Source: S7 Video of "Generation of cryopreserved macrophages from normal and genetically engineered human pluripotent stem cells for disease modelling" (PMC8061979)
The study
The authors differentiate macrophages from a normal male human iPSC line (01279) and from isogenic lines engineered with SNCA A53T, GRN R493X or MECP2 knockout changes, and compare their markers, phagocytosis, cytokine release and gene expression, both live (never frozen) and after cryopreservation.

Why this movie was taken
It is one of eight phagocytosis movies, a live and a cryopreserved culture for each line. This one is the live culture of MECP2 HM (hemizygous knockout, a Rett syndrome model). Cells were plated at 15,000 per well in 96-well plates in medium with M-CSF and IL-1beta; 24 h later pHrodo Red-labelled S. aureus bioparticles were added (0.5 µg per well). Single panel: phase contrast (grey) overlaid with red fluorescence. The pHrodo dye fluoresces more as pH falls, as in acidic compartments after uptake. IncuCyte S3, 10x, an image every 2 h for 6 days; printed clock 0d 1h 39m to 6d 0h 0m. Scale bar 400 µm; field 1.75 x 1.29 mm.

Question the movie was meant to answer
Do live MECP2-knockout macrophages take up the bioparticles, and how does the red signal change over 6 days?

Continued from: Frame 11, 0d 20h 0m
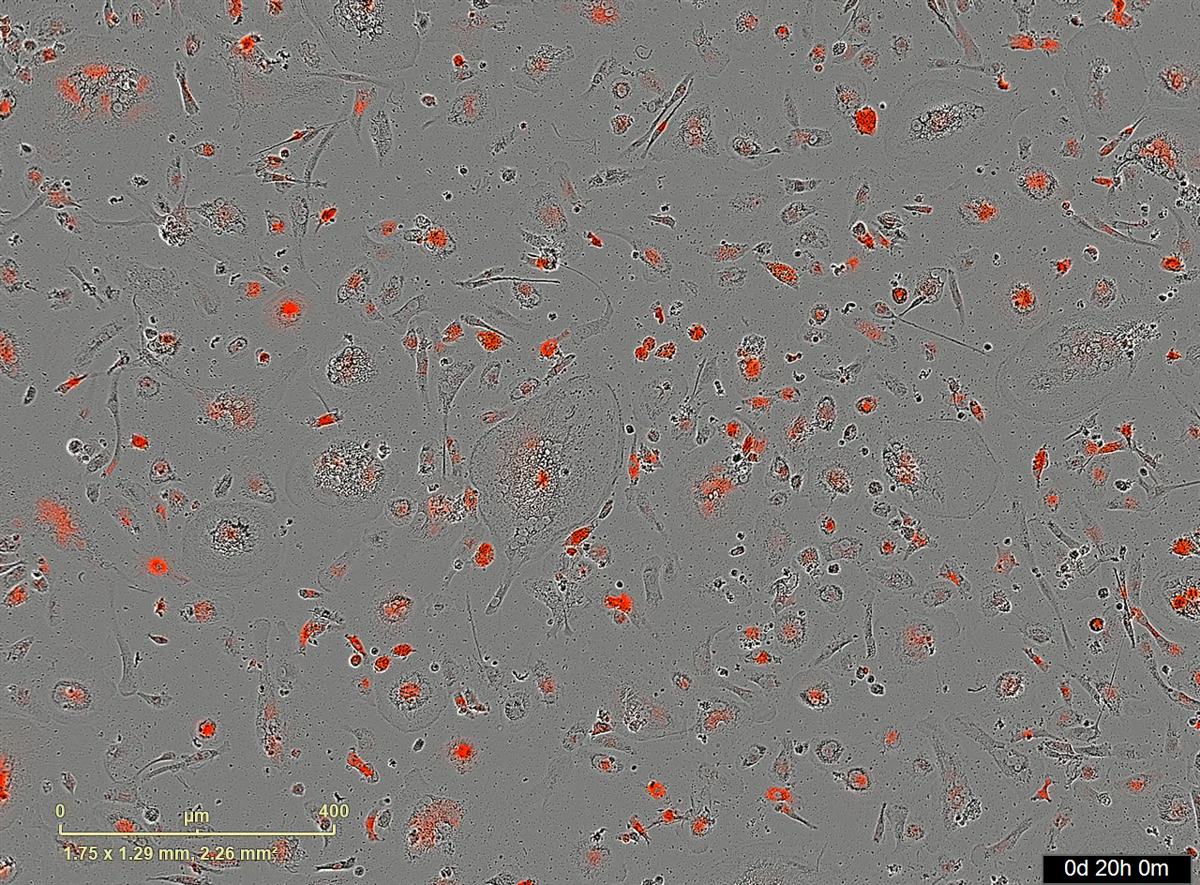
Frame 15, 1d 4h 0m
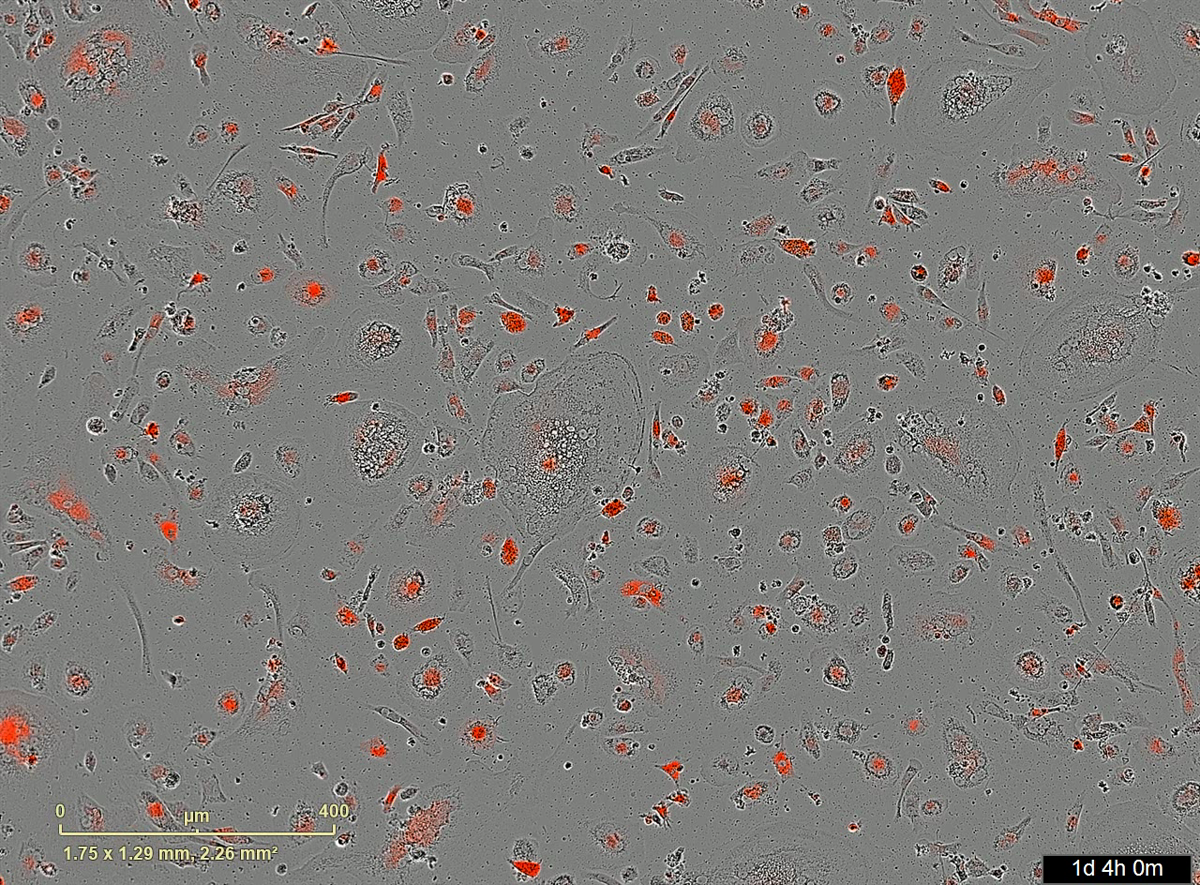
The MECP2-null macrophages still hold acidified cargo more than a day in, but pHrodo has slipped about a tenth, so removal or loss of signal is beginning to outpace new loading. In the broad flat cell the loss is larger: its central spot persists among more prominent vesicles, but the upper haze fades and the loaded area at its centre roughly halves. Dispersal, reduced acidity or degradation could explain this, with focus adding to it.

Some large cells reorganise. Near the upper right, two neighbouring round loaded cells have given way to one broad, elongated body with a continuous band of signal. It is present within two hours and persists for the rest of the interval, so they may have fused into a giant cell and pooled their phagolysosomes. Overlap or close contact could look the same, since membranes and nuclei are not labelled. The vesicle-packed giant's loosened mass stretched, then became a compact oval, so its earlier spreading was reversible. It still has few pHrodo spots. At the left, one blurred patch now shows a cell outline with a dark, nucleus-like gap, supporting loaded cells as the source of such haze.

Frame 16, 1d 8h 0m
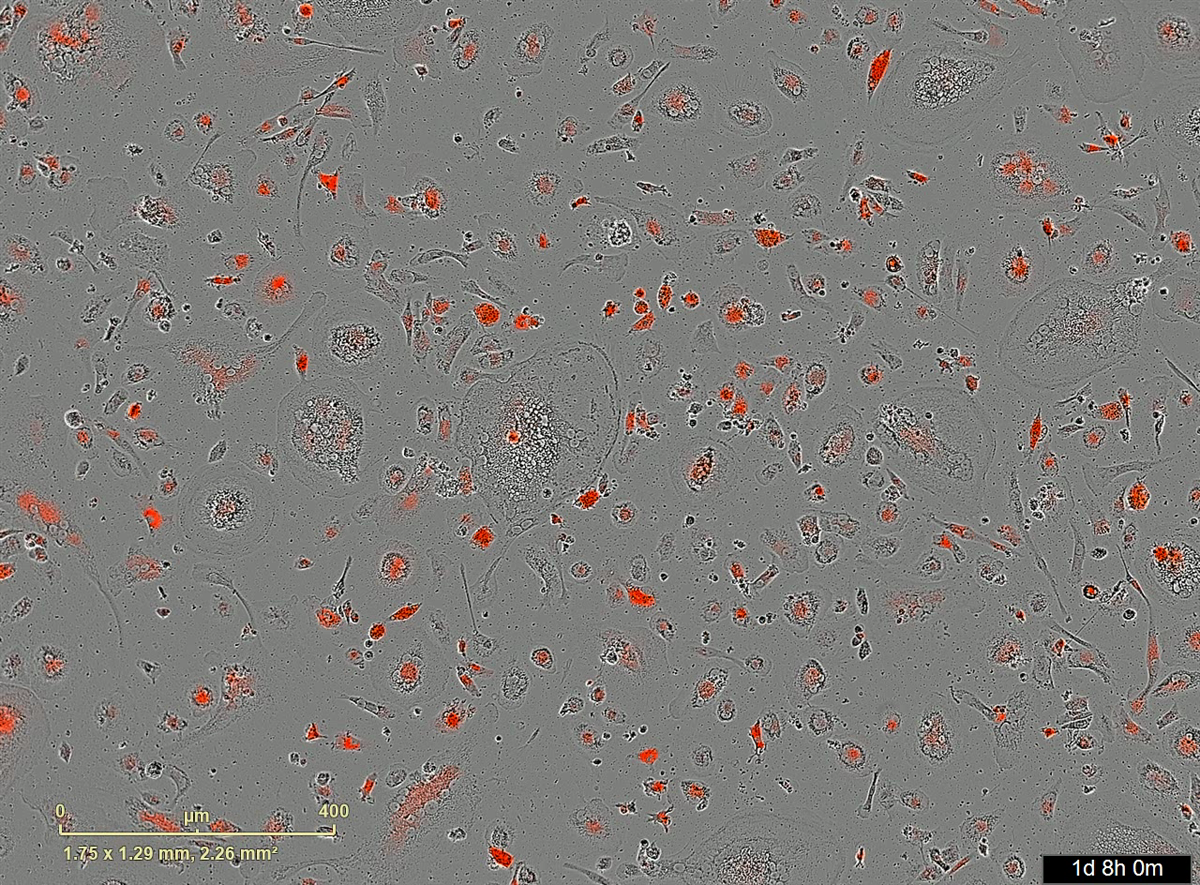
The MECP2-null macrophages still show no clear culture-wide gain or loss of pHrodo, and some large cells now rearrange as units or join neighbours. Near the upper right, the suspected fused cell has changed from an elongated band into one rounded body with acidified cargo in several patches. Remodelling as a single body strengthens the case for fusion, though nuclei and membranes remain unlabelled.

At the left edge, a large loaded cell now appears continuous with a slender, dark cell that lay apart four hours ago, giving it a long tail. Its pHrodo stays in the main body, so there is no sign of cargo sharing; this could be early fusion, contact or overlap.

The vesicle-packed giant's compact oval has loosened again and bulges at one end, with weak pHrodo patches inside, showing continued reversible cytoskeletal remodelling. The broad flat cell keeps its central spot, now smaller and sharper, as expected for a lasting phagolysosome cluster, although focus may contribute.

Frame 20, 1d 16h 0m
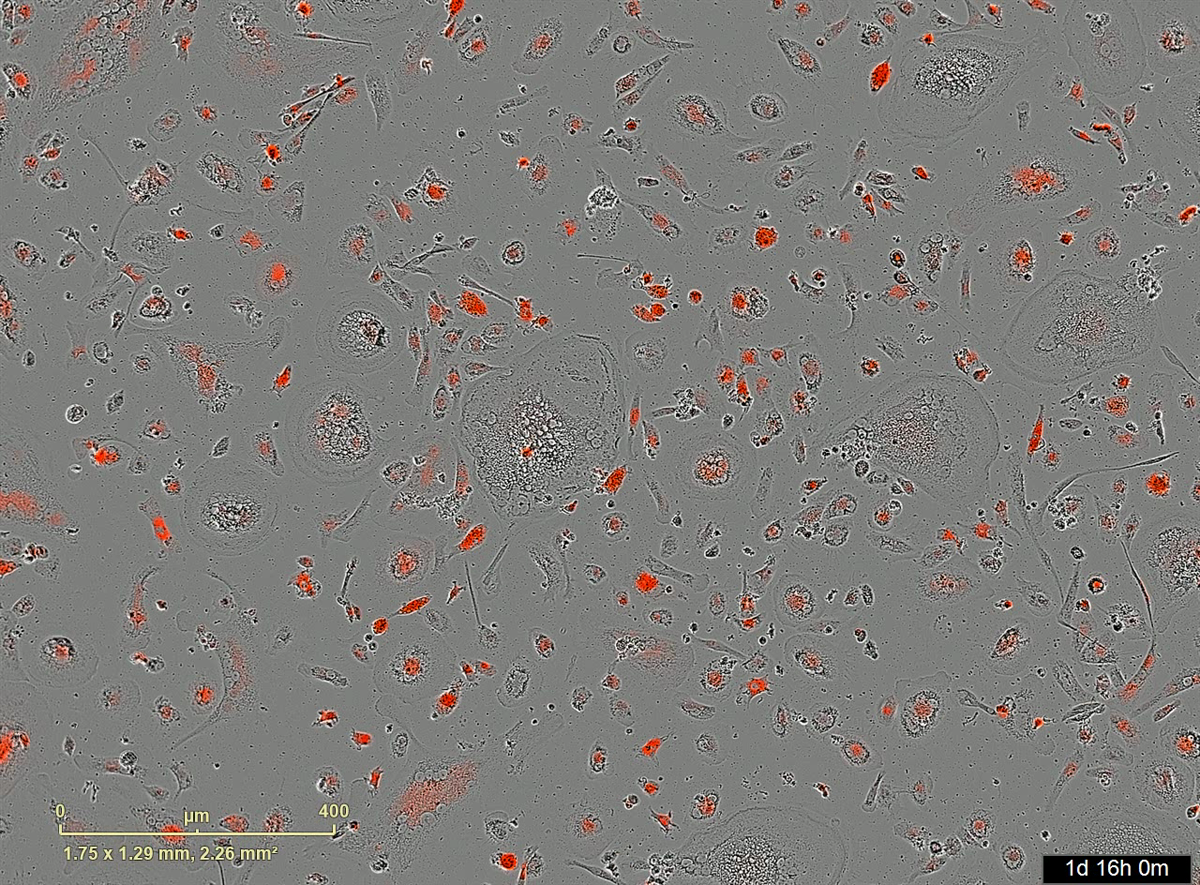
The MECP2-null macrophages keep their acidified cargo with little culture-wide change in pHrodo, while the dark specks between them thin by about a quarter. Cells probably sweep up free particles as they crawl, so fresh cargo is becoming scarcer, although some specks are debris. At the left edge, the long tail linking the loaded cell to a once-separate slender cell shortened over about six hours until no connection remained visible. The slender partner may have been drawn in, or the contact may simply have retracted; pHrodo stayed in the main body, so fusion is still unproven. Nearby, a crescent-shaped loaded cell spread its compact cargo into a long band and now meets another slender cell, probably through cytoskeletal polarisation.

Near the upper right, the suspected fused cell gathered its pHrodo patches into one central mass behind a broad margin, again behaving as one body. Right of the broad flat cell, another giant went from an elongated vesicle mass to a wide fan, tapering toward a clump of small phase-bright bodies. Its pHrodo remains faint, so this contact gives no proof of engulfment. The broad flat cell retains a smaller central spot.

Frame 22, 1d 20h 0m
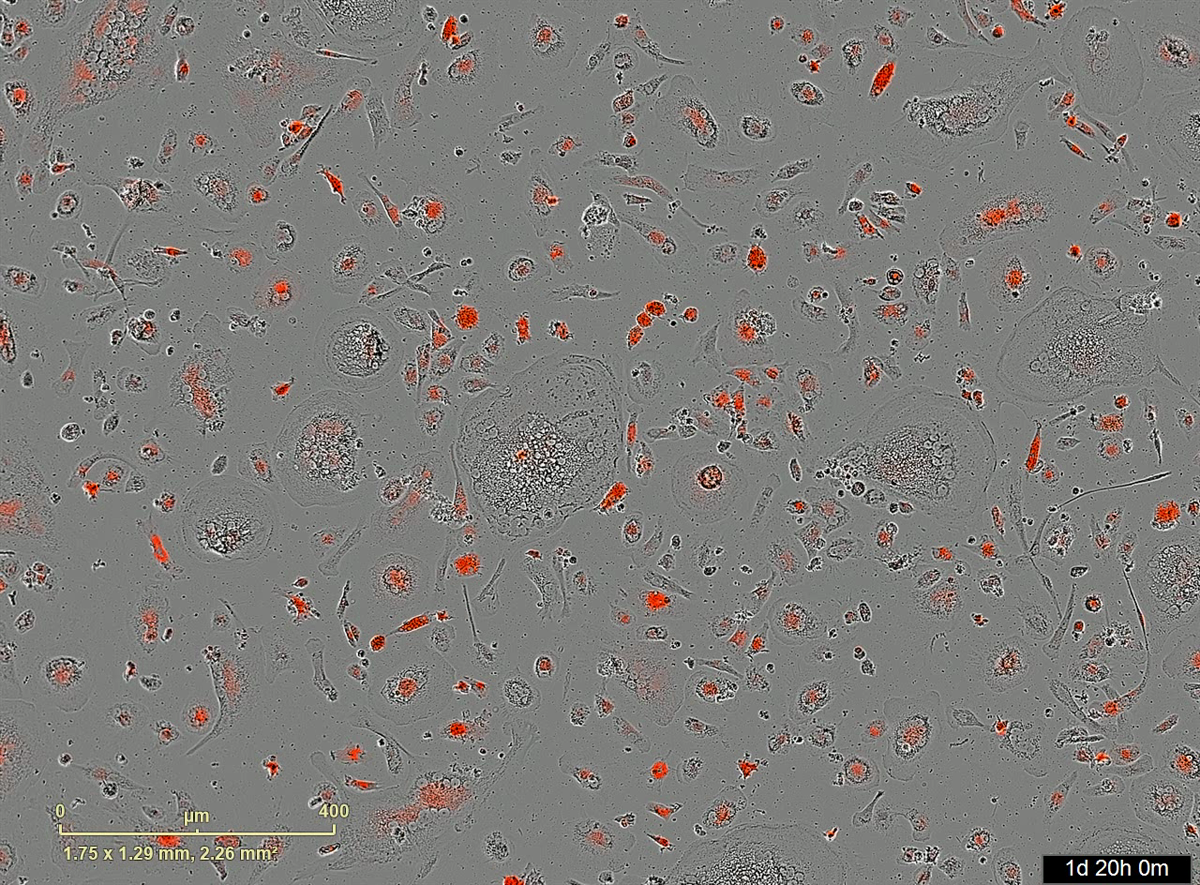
The MECP2-null macrophages still hold acidified cargo, though pHrodo across the culture edges down by a few per cent, while individual cells repack their load. Between the broad flat cell and the fan-shaped giant, a round cell draws its rosette of vesicles and pHrodo patches to one side within two hours, then into a tight, sharply bounded ball by four, leaving a faint trail of signal behind. The cell's outer margin barely changes, so shape alone is a poor explanation; dynein-driven clustering of phagolysosomes is more likely, although a compact loaded cell lying on top, or being engulfed, could look similar.

Cell shape remains reversible. Near the upper right, the suspected fused cell stretches its central mass back into a band, while the giant above it turns a rounded vesicle mass into an elongated one, probably as the cytoskeleton polarises. Left of the vesicle-packed giant and lower down, an elongated loaded cell retracts its tail during the last two hours.

The large cell above the scale bar develops a brighter patch at one end of its diffuse band; cargo transport or altered acidity could explain this, as could focus.

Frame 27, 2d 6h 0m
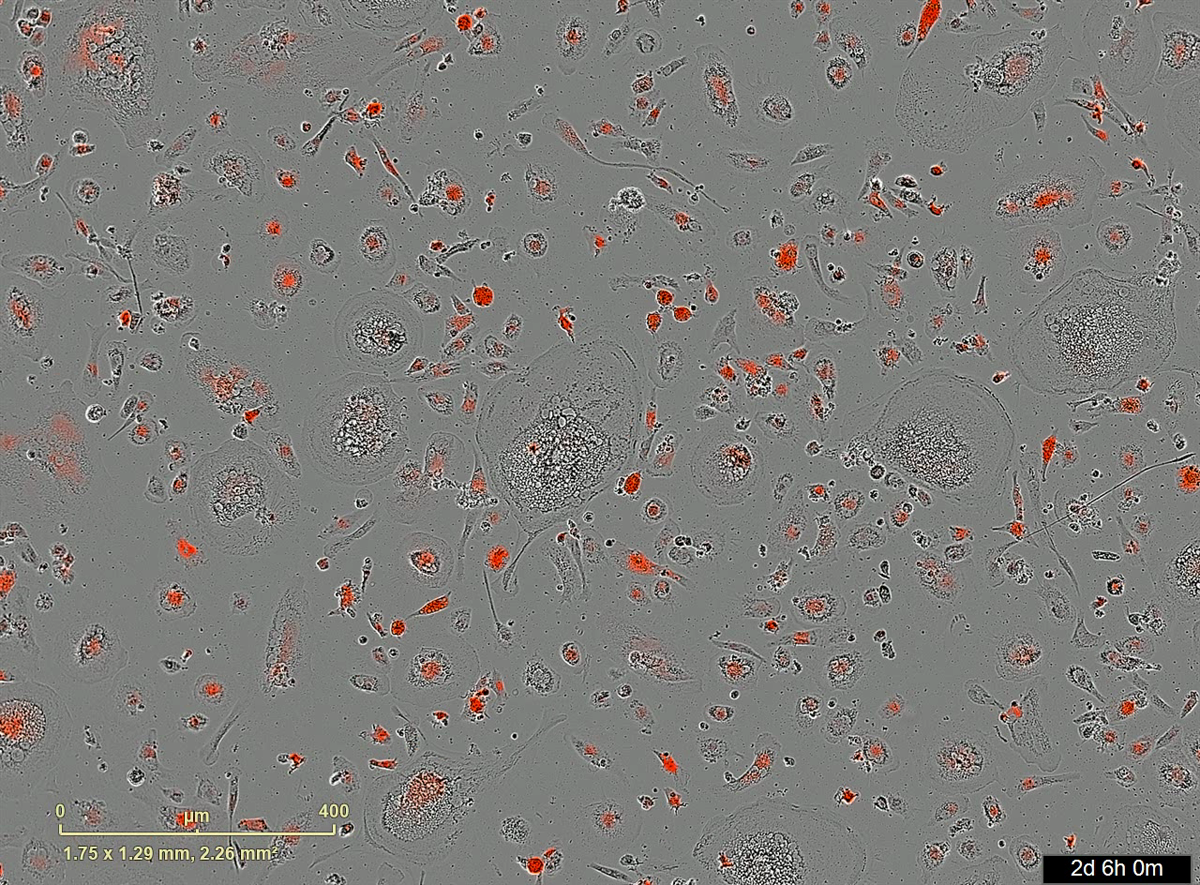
PHrodo in the MECP2-null culture continues its slow slide and is now about a quarter below its first-day peak, while vesicle packing in the large cells proves reversible. Between the broad flat cell and the fan-shaped giant, the round cell's tight ball opens on one side from 2d 2h: large clear vesicles gather beside it, and pHrodo stays mainly in the dense remainder. This fits gradual loosening of clustered phagolysosomes better than digestion of a swallowed neighbour, although focus may contribute. Above the scale bar, a large cell gathers its diffuse band into a vesicle-rich mass within about six hours and keeps it there, with a narrow tail trailing behind.

Lower left of the vesicle-packed giant, an elongated cell extends at both ends. Its lower extension narrows by 2d 4h and is separate by 2d 6h, leaving a slender body below. The cell may have shed cytoplasm when rear retraction failed, or a slender neighbour may have been touching it. The body shows no obvious pHrodo, so acidified cargo apparently stayed with the main cell; without a nuclear label, this cannot be called division.

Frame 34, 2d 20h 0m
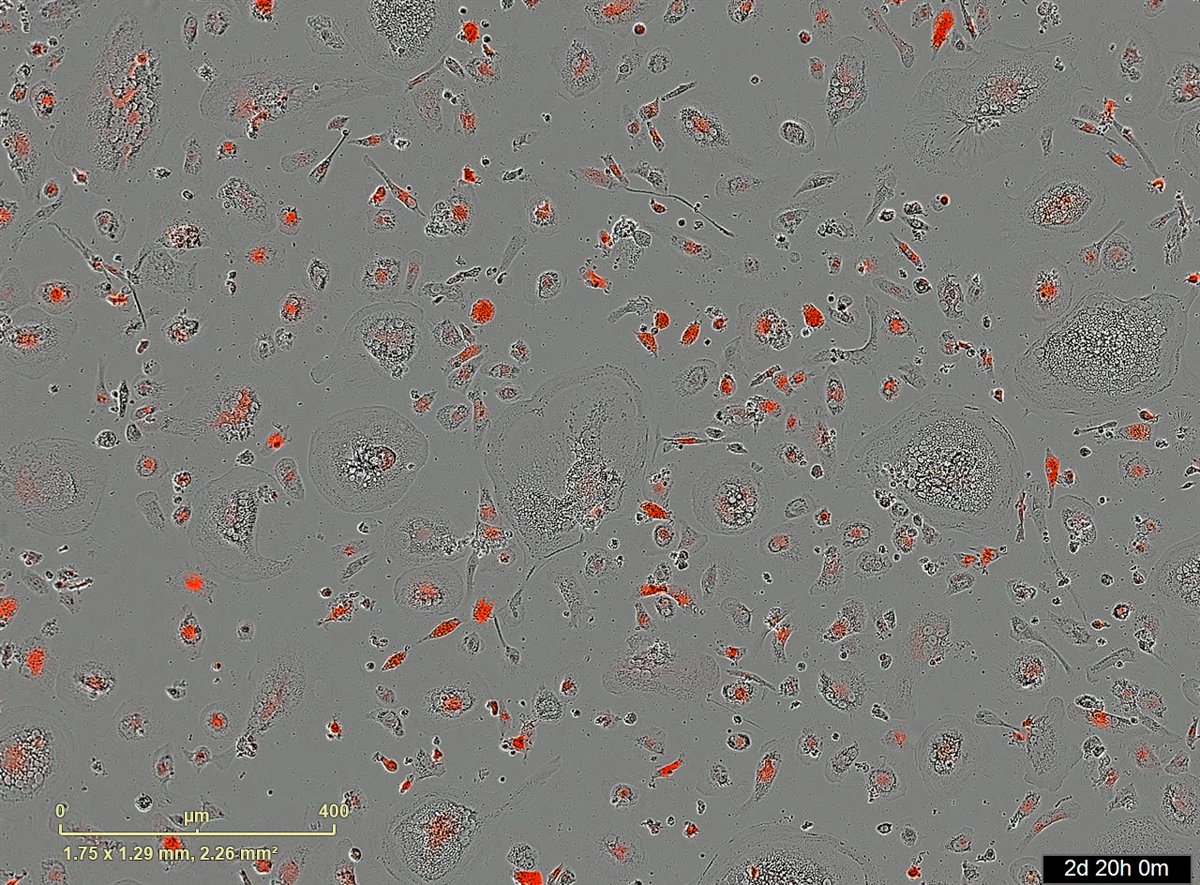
The MECP2-null macrophages still hold acidified cargo, but the culture's loaded area shrinks by about 15% over these 14 hours, while the largest cells reorganise their interiors. The broad flat cell lengthens its vesicle mass over about ten hours, then, between 2d 16h and 2d 20h, narrows it and bends it toward the tail. This leaves most of the upper cytoplasm clear inside a nearly unchanged margin. Its pHrodo spot shifts within the mass before spreading into faint patches, so the phagolysosome cluster I called lasting was mobile and reversible. Microtubule motors probably drive this repositioning; the weaker signal could reflect dispersal, reduced acidity or focus.

To its right, the fan-shaped giant loses its taper and rounds up, with larger vesicles filling its body. The phase-bright clump is no longer obvious at its former tip, but pHrodo stays weak, so engulfment remains unproven. At the left edge, a hazy loaded patch resolves into a round cell with faint signal, again linking such haze to out-of-focus or poorly outlined cells.

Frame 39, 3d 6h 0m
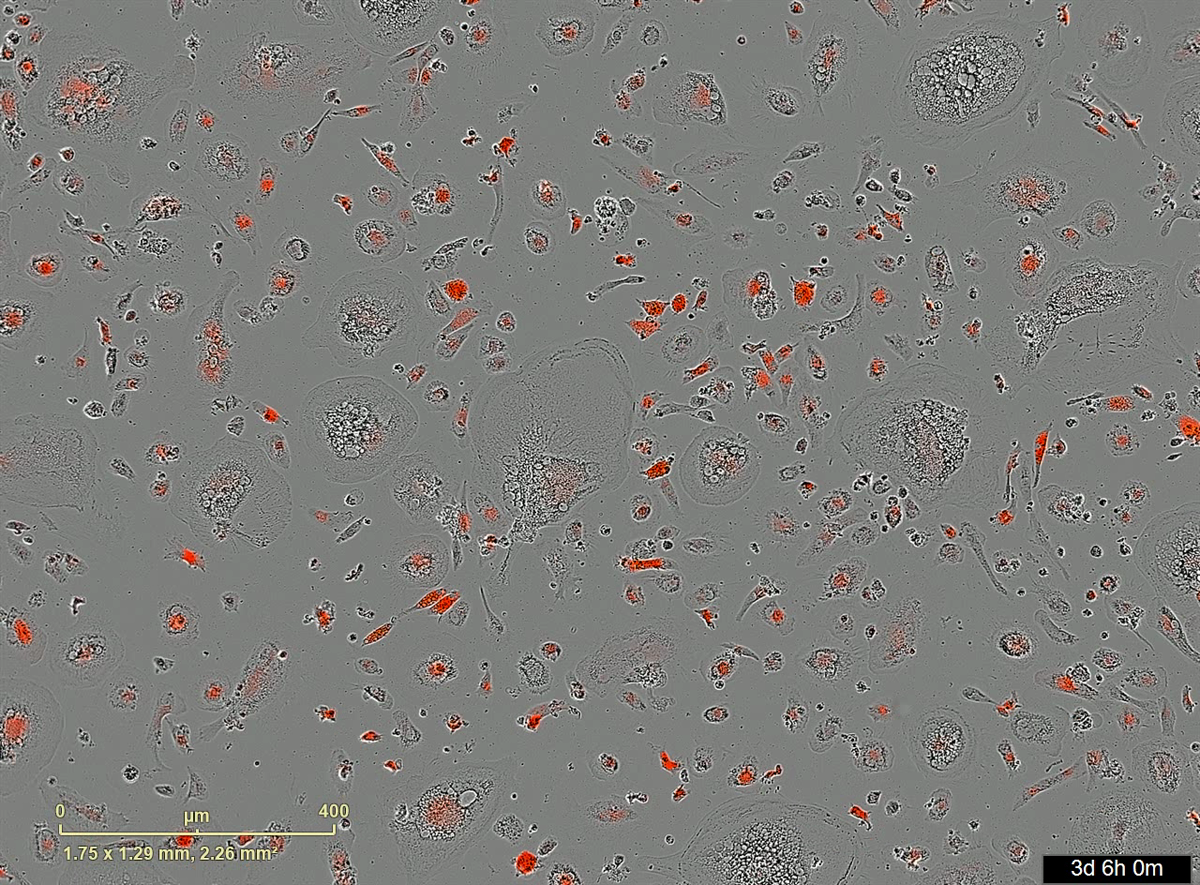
The MECP2-null macrophages lose about another tenth of their loaded area, while the giants keep repacking their vesicles. With few specks left between cells, new uptake probably no longer replaces signal lost to digestion, higher pH or loss of loaded cells. The broad flat cell sweeps its vesicle mass to its tail end within about four hours, passing through a V shape, then compacts it there, leaving a wide clear front. Its tail lengthens, then shortens. pHrodo gathers on one side of the mass, making permanent loss of acidity a poor explanation for its earlier faintness.

Two giants at the right change oppositely: the upper one rounds into a dome packed with large vesicles, while the lower one stretches its vesicle field into an arch. Reversible actin and microtubule remodelling probably drives both; neither gains much pHrodo. Right of the scale bar, a large loaded cell shows a clear oval vacuole in the last two images, without obvious pHrodo; a swollen macropinosome is possible. Below the broad cell, a bright round cell becomes a spindle beside its neighbour, still loaded and able to change shape.

